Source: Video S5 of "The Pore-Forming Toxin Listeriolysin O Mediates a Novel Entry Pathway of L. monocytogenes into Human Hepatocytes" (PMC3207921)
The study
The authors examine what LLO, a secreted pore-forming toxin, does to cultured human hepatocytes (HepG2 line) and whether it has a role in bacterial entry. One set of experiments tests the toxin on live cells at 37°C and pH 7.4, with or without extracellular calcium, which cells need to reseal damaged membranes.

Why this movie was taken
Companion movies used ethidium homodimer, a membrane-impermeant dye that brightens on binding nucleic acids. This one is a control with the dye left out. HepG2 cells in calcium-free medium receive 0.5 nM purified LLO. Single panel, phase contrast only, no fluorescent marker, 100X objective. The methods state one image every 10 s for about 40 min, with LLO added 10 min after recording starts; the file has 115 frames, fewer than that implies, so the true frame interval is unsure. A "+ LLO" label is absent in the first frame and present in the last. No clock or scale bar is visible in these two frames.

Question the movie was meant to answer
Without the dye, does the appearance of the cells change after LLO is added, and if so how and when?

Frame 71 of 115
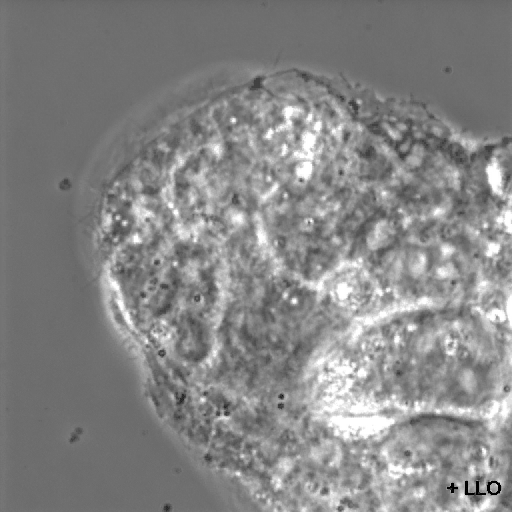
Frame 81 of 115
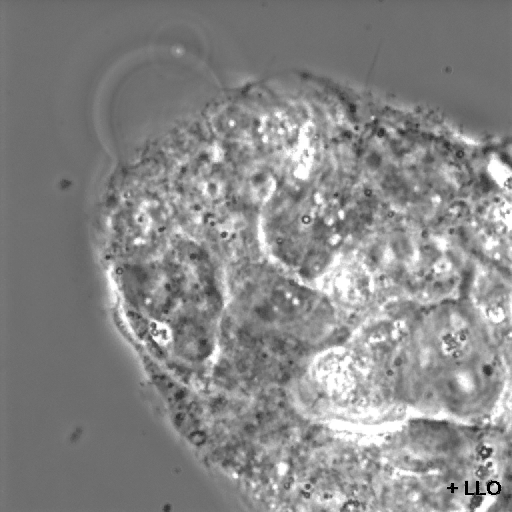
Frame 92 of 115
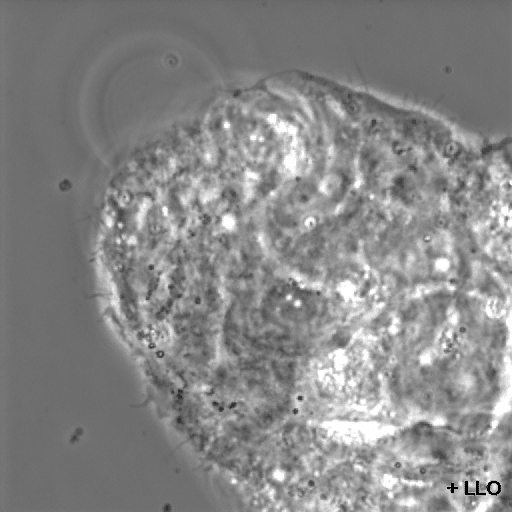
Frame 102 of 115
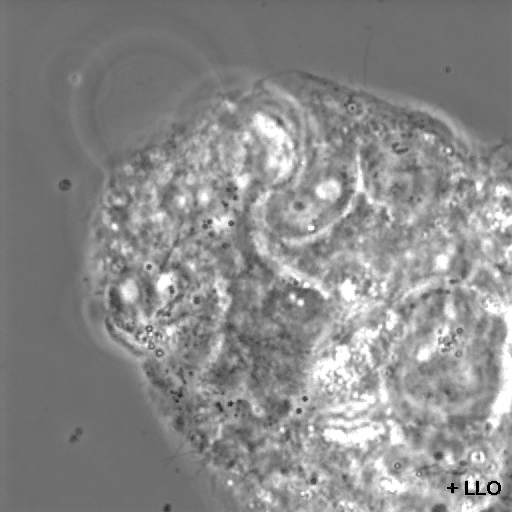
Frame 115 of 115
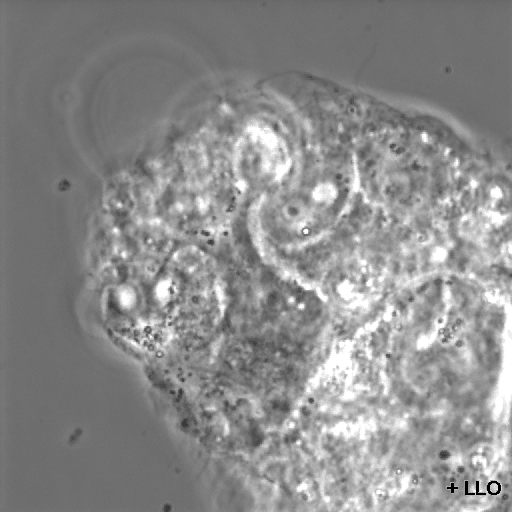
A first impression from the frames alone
A granule makes large jumps yet is almost always found along the bleb's distal rim. Seen: a single granule sits at or close to the bleb outline in the frames where it is clear. It shifts by a large part of the bleb width between adjacent frames (81 to 82, 101 to 102), and late in the movie it recurs near two places, the top and the outer side. Inference: such steps imply watery contents without a cytoskeletal mesh, but free diffusion in a sphere should often place it over the middle and near the base. It may be loosely held to the membrane and slide on it, be carried by internal flow, or adhere outside. It could serve as a built-in probe of bleb viscosity and attachment.

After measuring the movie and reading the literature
A granule steadily circles a toxin-induced cell bleb
In one liver cell treated with a pore-forming toxin, a granule that seems to hop at random around a large membrane bubble in fact goes round it in a repeating one-way loop, about once every four movie frames, which free diffusion does not explain; what drives it is untested.

What could not be tested comes first. This is one granule on one bleb. No tracer shows flow in the medium, inside and outside of the membrane cannot be told apart, and about four samples per turn leave true speed and sense open to aliasing. The only comparable bleb in another movie (S3) has no trackable granule.

The first reader saw a granule leap between frames yet sit nearly always on the distal rim, and thought of loose binding, internal flow or outside adhesion. The leaps are real. The rim preference is partly a focus effect: subtracting a temporal median shows the granule in nearly every frame, often as wide, faint rings. Strongly defocused or sharply focused, it is mostly inside the outline; at moderate defocus it is at 0.92-1.06 of the radius in 13 frames. A particle on or near a sphere would look like this.

In order, the positions are not random. They repeat every 4.1 frames for about eight cycles, and image contrast, which needs no tracking, repeats likewise; so does each half. Near focus the granule goes left in 7 of 8 steps; far from focus it goes right in 7 of 7. Phase advances the same way in 30 of 31 intervals, or 29 of 31 with automatic picks. None of 4,000 diffusion runs reached 29. Debris, cell sharpness and rim radius do not share the period.

Some measurements are weaker. Motion across the edge is only marginally periodic (p=0.052), the cycle explains about a third of the variance along the edge, and smaller particles are also present. The loop's exact shape is therefore less certain than its direction.

The best reading is a granule carried by steady circulation about the axis from cell through bleb. Why is untested. Gentle flow of medium turning a fluid membrane, as in tank-treading of adhered vesicles, is plausible; internally driven flow is a rival, though the rhythm outlasts most bleb growth. If frames are about 20 s apart, as the 198x speed-up suggests against the stated 10 s, a turn takes about 80 s.

The paper says only that cells swell and lyse in this movie; Figs 5 and S6 show dye results. Ten title-and-abstract searches found no such orbit on a toxin bleb, so this is a new case of a known physical kind. Faster z-stacks with beads in the medium would decide the driver.

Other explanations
1. Free diffusion in or on a sphere (including loose membrane tethering, the first reader's lead): steps are of a possible size in water, but 0 of 4,000 simulated runs matched the one-way phase. <5%.
2. Flow generated inside (cell into bleb, or through pores): the bleb grows from 65 to 74 px, but mostly before frame 96 while the period persists. Not excluded, about 25%.
3. Granule outside, on a turning membrane or in an eddy: r/R reaches about 1.05; first seen at 77, after the bleb forms at 73. Not excluded, about 20%.
4. Several granules taken for one: smaller ones exist and could not be tracked as orbiting or not. They do not create the contrast period, but leave about 7% that the loop is partly mis-linked.
5. Stage or focus cycling: tested, no matching period in debris, sharpness or rim. <2%.
6. Aliased faster or opposite rotation: still directed circulation, cannot be excluded.

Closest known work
Nearest opened: PMC13597639 (passages read), adhered vesicles in shear flow: a tracked simulated membrane vertex circles the vesicle (tank-treading), stated to be the dominant motion reported for adhered vesicles. Same: circulation round an attached membrane sphere. Differs: simulation/lipid vesicles, imposed flow.
PMC7817837 (passages read): quantum dots show more fluid cytoplasm in expanding blebs; short-time mobility, no circulation in the passages read.
PMC6391022 (keyword search only, no match): cytoplasm inflow during blebbing.
PMC9576269 (abstract only): suspended cells tank-tread in imposed shear.
Left as new: a regular granule orbit on a toxin-induced bleb attached to a cell with no deliberately imposed flow described; not found in 10 searches, which cover titles and abstracts only.

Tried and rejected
Diffusion, first with an unequal null using true height, then with a contrast proxy. Picking bias: strict automatic picks in four frames. Focus or stage cycling: no matching period. External flow: one outside particle in one frame only, uninformative. Second granule as an independent tracer: too few sightings, no conclusion. Second bleb (S3): no usable granule. The detector failed in frames 73-83 because of the fast-growing rim, so those are excluded from statistics.

